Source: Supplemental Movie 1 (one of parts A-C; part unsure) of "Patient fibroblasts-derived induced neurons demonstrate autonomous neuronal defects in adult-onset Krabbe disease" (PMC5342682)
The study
The authors convert skin fibroblasts from healthy people and from two patients with adult-onset Krabbe disease (KD1 and KD2, each with two different mutations in the lysosomal enzyme gene GALC) directly into induced neurons by knocking down PTBP1, and compare the cells.

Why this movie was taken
To watch mitochondria and lysosomes in live induced neurons. Cells were transfected with Mito-GFP (green, mitochondria) two days before imaging and incubated with Lysotracker-Red (red, lysosomes). The movie has three parts: a healthy control, KD1 and KD2. This file is a single panel showing one of them; no label in the frames says which, so the genotype is unsure. No psychosine treatment is mentioned for this movie. DeltaVision fluorescence microscope, one frame every 3 s for 3 min (61 frames); elapsed time is printed at lower left. Scale bar 15 µm.

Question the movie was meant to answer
What shape do the mitochondria have, how are they distributed, and how do they and the lysosomes behave over three minutes?

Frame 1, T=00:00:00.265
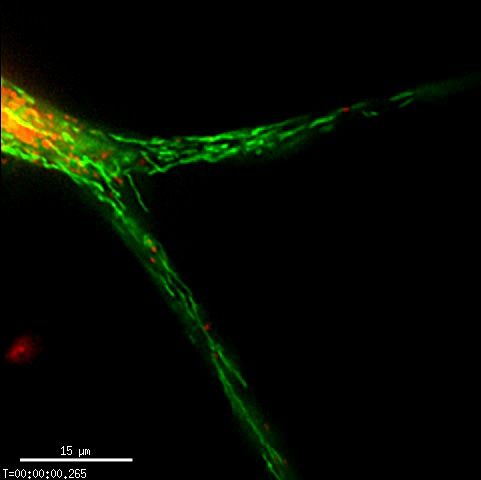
This induced neuron, reprogrammed from a human skin fibroblast, has to supply two long processes from one cell body. Mitochondria make ATP and buffer calcium, and the balance of fusion and fission sets their length. Acidic lysosomes, marked by Lysotracker, break down worn organelles and lipids, including GALC's substrates galactosylceramide and psychosine. In neurons generally, kinesin and dynein carry both organelles along microtubules. If GALC is deficient, psychosine could build up and disturb mitochondria or transport, so the movie probes organelle shape, spread and movement.

At the start, Mito-GFP shows mostly long, thin mitochondria, many several micrometres long, lying parallel to each process, probably along its microtubules. This argues against widespread fragmentation and suggests that fusion is keeping up with fission. They are densely bundled where the processes leave the cell body; far out in one process they thin to a few short, separate pieces. Lysosomes crowd the cell body, as expected near the nucleus, with only scattered single ones in the processes. Their overlap with mitochondria in the cell body may simply reflect its thickness, so it does not establish contact or mitophagy. The elongated network would fit a healthy cell, but cannot identify the genotype, and one frame cannot reveal movement.

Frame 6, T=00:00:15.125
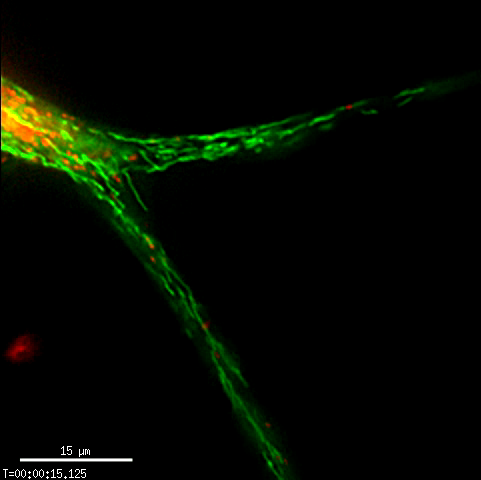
Over these 15 seconds, the neuron moves a few organelles slowly in both directions while most hold their place. In the thin far part of one process, a mitochondrion slides away from the cell body: its leading end advances about 1.5 µm and its trailing end about 1 µm, so this is mostly transport, at nearly 0.1 µm/s, with little stretching. The neighbour beside it barely shifts, so drift of the process is unlikely. A fainter piece starts to show behind it, perhaps a second mitochondrion that it is sliding off.

Two lysosomes creep the other way. One at the branch point and one along the upper edge of the branch each move roughly 1 µm toward the cell body, at under 0.1 µm/s. In mouse neurons, moving mitochondria average about 0.6 µm/s (PMC2515853), so motors here may be pulling against tethers or crowding. Direction does not name the motor: dendrites contain microtubules of both orientations (PMC5746200), and these processes are not identified.

The long mitochondria keep their shape and alignment, with no clear fission or fusion. Many neuronal mitochondria normally stay docked, so this slow interval does not by itself indicate a transport defect.

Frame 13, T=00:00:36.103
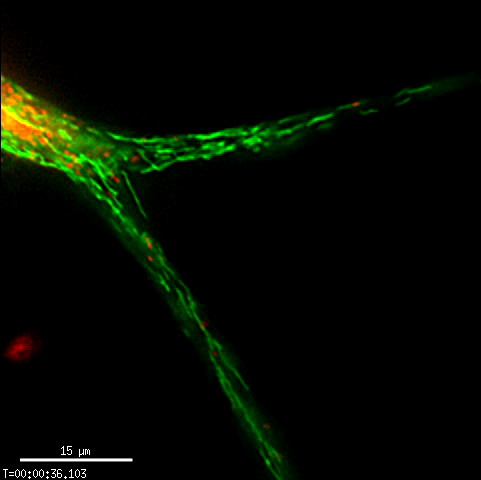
The neuron now stretches one mitochondrion while it carries another along. At the branch point, a thin, straight mitochondrion keeps its cell-body end nearly fixed while its other end advances about 1 µm into the lower process, mostly in the second half of the interval. It lengthens from roughly 6 to 7 µm, so this is stretching more than transport. A motor probably pulls the free tip along a microtubule while the rear stays tethered, although a change of focus could add apparent length. The far mitochondrion in the other process behaves differently: both its ends move outward by 1 µm or more and its length stays near 3.3 µm, so the whole organelle is travelling. The fainter piece behind it stays put, which supports two mitochondria sliding apart.

A lysosome in that far process moves about 1 µm outward, near 0.05 µm/s, whereas the short mitochondrion just beyond it stays put. The lysosome along the upper edge of the branch creeps another 1 µm toward the cell body, mostly before 0:24. The branch-point lysosome moves back and forth, so its earlier motion was not a sustained run. Small shared shifts of organelles in the lower process probably reflect the process itself moving. No clear fission or fusion occurs.

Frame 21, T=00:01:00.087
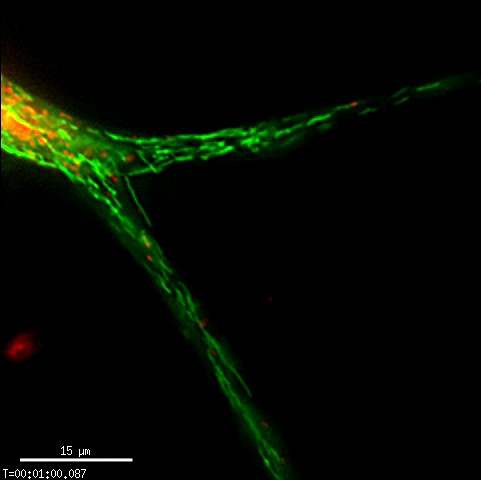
The neuron is now moving mitochondria in both directions at once. At the branch point, the thin mitochondrion that had been stretching starts to travel: its front advances about 1 µm outward and its rear follows by about 0.6 µm, so whatever held the rear has probably loosened. Nearby, a mitochondrion along the lower edge of the other process extends nearly 2 µm toward the cell body, mostly after the first 10 seconds. Opposite motion so close together argues against drift and fits opposing motor pulls on different organelles.

In the far process, the outer mitochondrion advances another 1.2 µm with front and rear together, and a clear gap opens between it and the fainter piece behind. Over the first minute it has travelled nearly 4 µm, at about 0.06 µm/s, without getting shorter or dimmer. That fits one mitochondrion sliding off another better than stretching followed by fission, although a break in a faint link cannot be excluded. Its neighbours shift slightly toward the cell body, making outward drift unlikely.

The branch-point lysosome resumes its slow creep toward the cell body, and the lysosome along the upper edge gains about another 1 µm the same way, again without a fast run. Most mitochondria remain long and aligned, so there is still no general fragmentation.

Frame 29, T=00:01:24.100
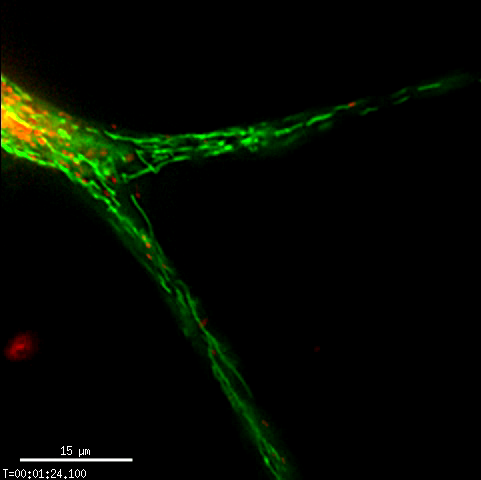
The neuron now makes its clearest organelle runs so far, again in both directions. At the branch point, the thin mitochondrion finally leaves its place. Its rear holds until about 1:15, lying against the neighbouring mitochondrion, then jumps nearly 2 µm outward within 6 seconds while its front barely moves, so it shortens and bends; the front then advances about 1 µm. This inchworm order supports the earlier idea of a tethered rear: tension probably built up, the tether let go, and motor pulling resumed. A small bright knob stays on the neighbour's tip, so a contact may have broken or a piece may have been left behind, but fission is not shown.

Two lysosomes head toward the cell body. One beside this mitochondrion covers about 2 µm in the 3 seconds after 1:03, near 0.7 µm/s, then stops; that is a normal motor speed. Another, the one that has been creeping along the upper edge of the branch since the start, speeds up and travels about 3 µm in 15 seconds, near 0.2 µm/s, then pauses. Lysosomal transport is therefore working, in bursts. The far mitochondria stay put and their gap persists.

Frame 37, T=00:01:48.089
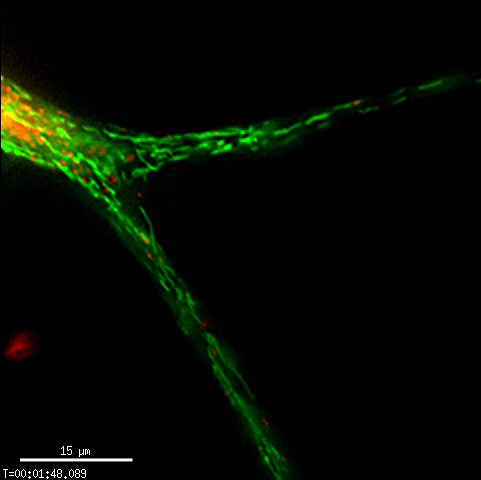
The neuron keeps switching the direction of individual organelles. The lysosome at the upper edge of the branch, which last ran toward the cell body, now steps back and forth, then moves outward about 1 µm in the last 3 seconds. A tug between dynein and kinesin on one organelle would explain this.

The thin mitochondrion's rear advances about 2 µm down the lower process, mostly between 1:27 and 1:39, then nearly stops. The lysosome beside it stays behind, so they are not carried together and drift is unlikely.

The long mitochondrion that had extended toward the cell body along the lower edge of the other process now changes shape: from about 1:36 its straight tip gives way to short hooks, with its continuous part ending about 1.4 µm further back. This could be fission at the tip, but retraction, bending or focus could look the same. Most other mitochondria remain long, and the far gap persists, so remodelling is local.

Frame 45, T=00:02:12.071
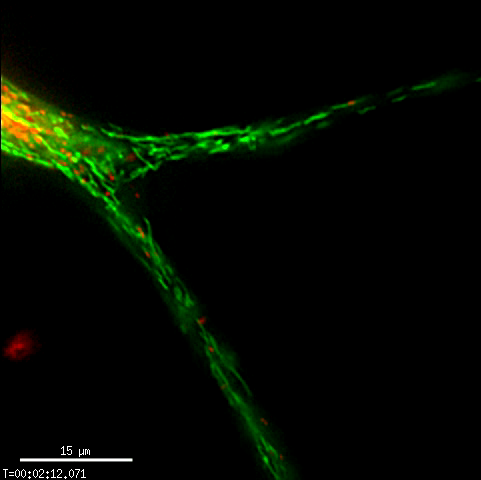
The neuron keeps transporting individual organelles in opposite directions. At the branch point, the thin mitochondrion resumes its outward crawl: its rear holds until about 1:51, then advances roughly 1.6 µm by 2:09, near 0.1 µm/s. Many other organelles in the lower process shift slightly toward the cell body, so drift would oppose this movement; motor pulling against tethers or crowding remains likely.

The lysosome at the upper edge of the branch turns round again. It inches outward until about 2:06, then runs back toward the cell body by about 1 µm in 6 seconds, so neither direction wins for long. In the far process, the outer mitochondrion shifts almost 1 µm toward the cell body without clearly changing length, and a lysosome closer in moves about as far the same way, mostly between 1:51 and 2:00. Short mitochondria between them barely move, so the process is not simply sliding.

The hooked tip at the branch looks a little straighter, and a faint curved link spans the space beyond it, while a short piece still sits apart near the cell body. Bending or focus therefore explains it at least as well as fission. Most mitochondria remain long, so the overall network is stable despite this local movement.

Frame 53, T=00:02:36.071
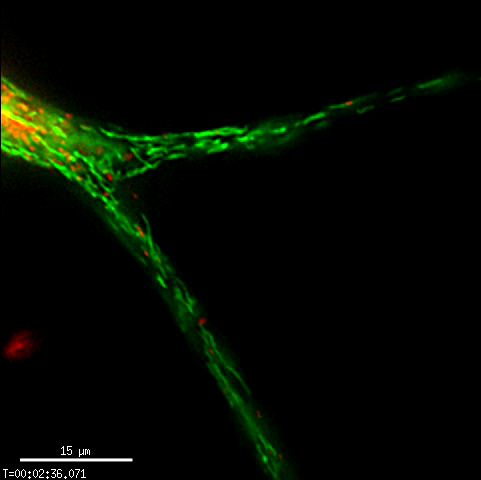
The neuron now gives its best candidate for mitochondrial fission. In the other process, between the branch and the far short mitochondria, a strand with a thick part near the cell body and a thin outer tail loses its connection between 2:24 and 2:27. The thick part brightens and rounds up, a short fragment stays behind, and the dark gap between them is still there at 2:36. Recoil of the thick part fits a real break of something under tension. Drp1-driven division is probable, but overlap or a tilt out of focus cannot be excluded, and no Lysotracker signal lies at the break. In HeLa cells, lysosomes mark only just over half of division sites (PMC8429648), so their absence does not argue against fission.

Meanwhile the outermost mitochondrion goes back outward by almost 1 µm, with front and rear moving together, while its short neighbours creep slightly toward the cell body, so drift is unlikely. The lysosome at the upper edge of the branch continues inward and is lost in the cell body by about 2:24. In the lower process, a distant lysosome moves about 1 µm toward the cell body, mostly between 2:27 and 2:33. The thin mitochondrion stops crawling and slips back slightly with its neighbours. The formerly hooked tip at the branch is straight again, which weakens fission there.

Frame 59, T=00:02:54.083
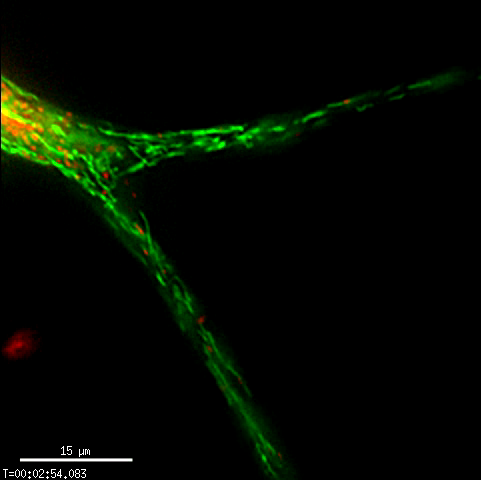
The neuron now drives lysosomes at full motor speed in both directions. From about 2:48 to 2:54, a small lysosome runs outward along the upper process by about 7 µm, at roughly 1.2 µm/s, past mitochondria that barely move; it was too faint to follow surely before 2:48. In the lower process, the distant lysosome that took a short step earlier barely moves until about 2:45, then travels roughly 5 µm toward the cell body in 9 seconds, at 0.5–0.6 µm/s. Neighbouring mitochondria stay in place, which rules out drift and shows that the slower movements seen before do not reflect a general block of transport.

The lysosome that has long hovered at the branch point moves inward by about 2 µm, mostly after 2:39. It briefly overlaps Mito-GFP signal, which alone does not show contact or mitophagy.

The outermost mitochondrion shifts back inward by more than 1 µm, its neighbours much less, so it is shuttling around one place. The break in the strand at the outer part of the branch stays open, with its small fragment still separate, so it is more than a flicker and remains a probable fission. Most other mitochondria remain long.

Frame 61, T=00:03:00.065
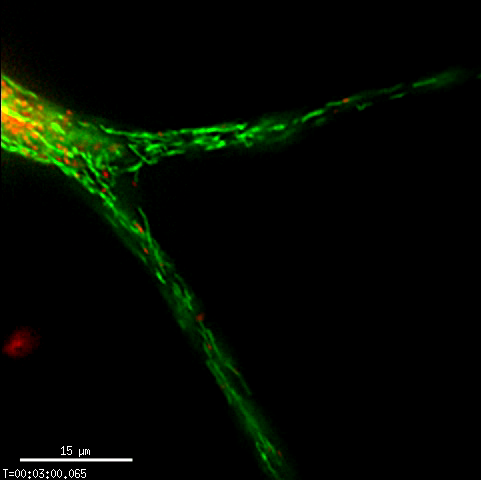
In its final seconds the neuron keeps a lysosome running outward at full motor speed. The small lysosome that set off at about 2:48 travels roughly 6 µm further along the upper process, near 1 µm/s, so it has covered about 13 µm in 12 seconds without turning back. The inward-moving lysosome in the lower process slows, pausing and then gaining about another 1 µm. Fast transport therefore works in both directions, though which motor drives each run depends on microtubule orientation, which this movie does not show.

At the branch point, another lysosome rises about 1 µm, mostly before 2:57, toward the mitochondrion that formed hooks earlier. At 3:00 that mitochondrion shows a thin side arm, about 1.5 µm long, ending near the lysosome. A motor could be pulling out a tubule, but bending or focus could explain it, and one frame does not establish contact.

The outermost mitochondrion shuttles outward again by about 0.7 µm, and the broken strand is still apart more than 30 seconds after its break. Over three minutes, the network stays long and aligned, with one probable fission, mostly short mitochondrial movements and bursts of lysosomal transport. That fits a healthy cell but does not settle the genotype.

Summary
This induced neuron supplies two processes from one crowded cell body. Mito-GFP shows long mitochondria aligned along each process, bundled near the cell body and sparse far out in one process. Lysotracker-marked lysosomes cluster in the cell body, with scattered ones beyond it. In neurons generally, kinesin and dynein move both organelles along microtubules, while tethers hold many mitochondria still.

In the first minute, the outermost mitochondrion slid nearly 4 µm outward at constant length, then shuttled by about 1 µm. A thin mitochondrion at the branch stretched, freed its rear at about 1:15 and crawled outward until about 2:09. One lysosome crept about 6 µm toward the cell body by 1:15, turned outward, then ran back in after 2:06. Faster bursts included about 0.7 µm/s inward after 1:03, 0.5–0.6 µm/s inward after 2:45, and 13 µm outward near 1.1 µm/s from 2:48 to the end. One strand broke at about 2:27 and stayed apart, a probable fission; no fusion was certain, and the network stayed elongated.

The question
The movie answers shape and distribution clearly for this field. The 0:00 and 3:00 frames both show mainly long, parallel mitochondria, short ones far out in one process, and lysosomes concentrated in the cell body.

It answers behaviour partly. Most mitochondria move little, a few slide, extend or crawl, and lysosomes pause, reverse and sometimes run fast (1:03–1:15, 1:48 and 2:45–3:00). Three minutes in what looks like one focal plane cannot prove fission, fusion or mitophagy, and the crowded cell body hides individual organelles.

It cannot by itself say whether Krabbe disease changes any of this. The published legend describes string-like mitochondria in the control and fragmentation or accumulation in the patient cells. This cell matches the control description, and its files come first in a set whose legend lists the control first, so it is probably the control, though no label confirms it. Two other cells opened from the same set of movies differ: one carries more lysosomes along its process, and the other has rounded, swollen mitochondria in one stretch. One cell of each kind cannot establish a disease effect.

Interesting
First, the thin branch mitochondrion stretched, released its rear and then advanced (0:15–1:24). This could mean motor pulling against a tether. I am fairly sure of the sequence, but not of the tether. Imaging it with labelled microtubules and ER, then depleting the anchor syntaphilin, would test this. Labelled microtubule plus ends would also tell which motor drives each direction, since dendrites contain microtubules of both orientations (PMC5746200).

Second, at about 2:27 a strand lost its thin link within 3 seconds; its thick part brightened and a short fragment stayed apart to the end. No Lysotracker signal lay there, although in HeLa cells lysosomes mark over half of division sites (PMC8429648). I am moderately sure this is fission; labelled Drp1 and faster three-dimensional imaging would test it.

Third, many organelles in both processes creep toward the cell body. The whole field drifts by about 0.8 µm, since debris outside the cell and the cell body shift similarly; beyond that, roughly 0.5–1 µm of creep remains. The processes might be shortening or under tension, and part of the branch lysosome's slow creep may be this shared shift. My confidence is low to moderate; fiducial beads, a membrane label and myosin II inhibition would test it.

Fourth, at 3:00 a side arm extends from a mitochondrion toward a lysosome. It could be a tubule pulled by a motor or a developing contact, but it rests on one frame.

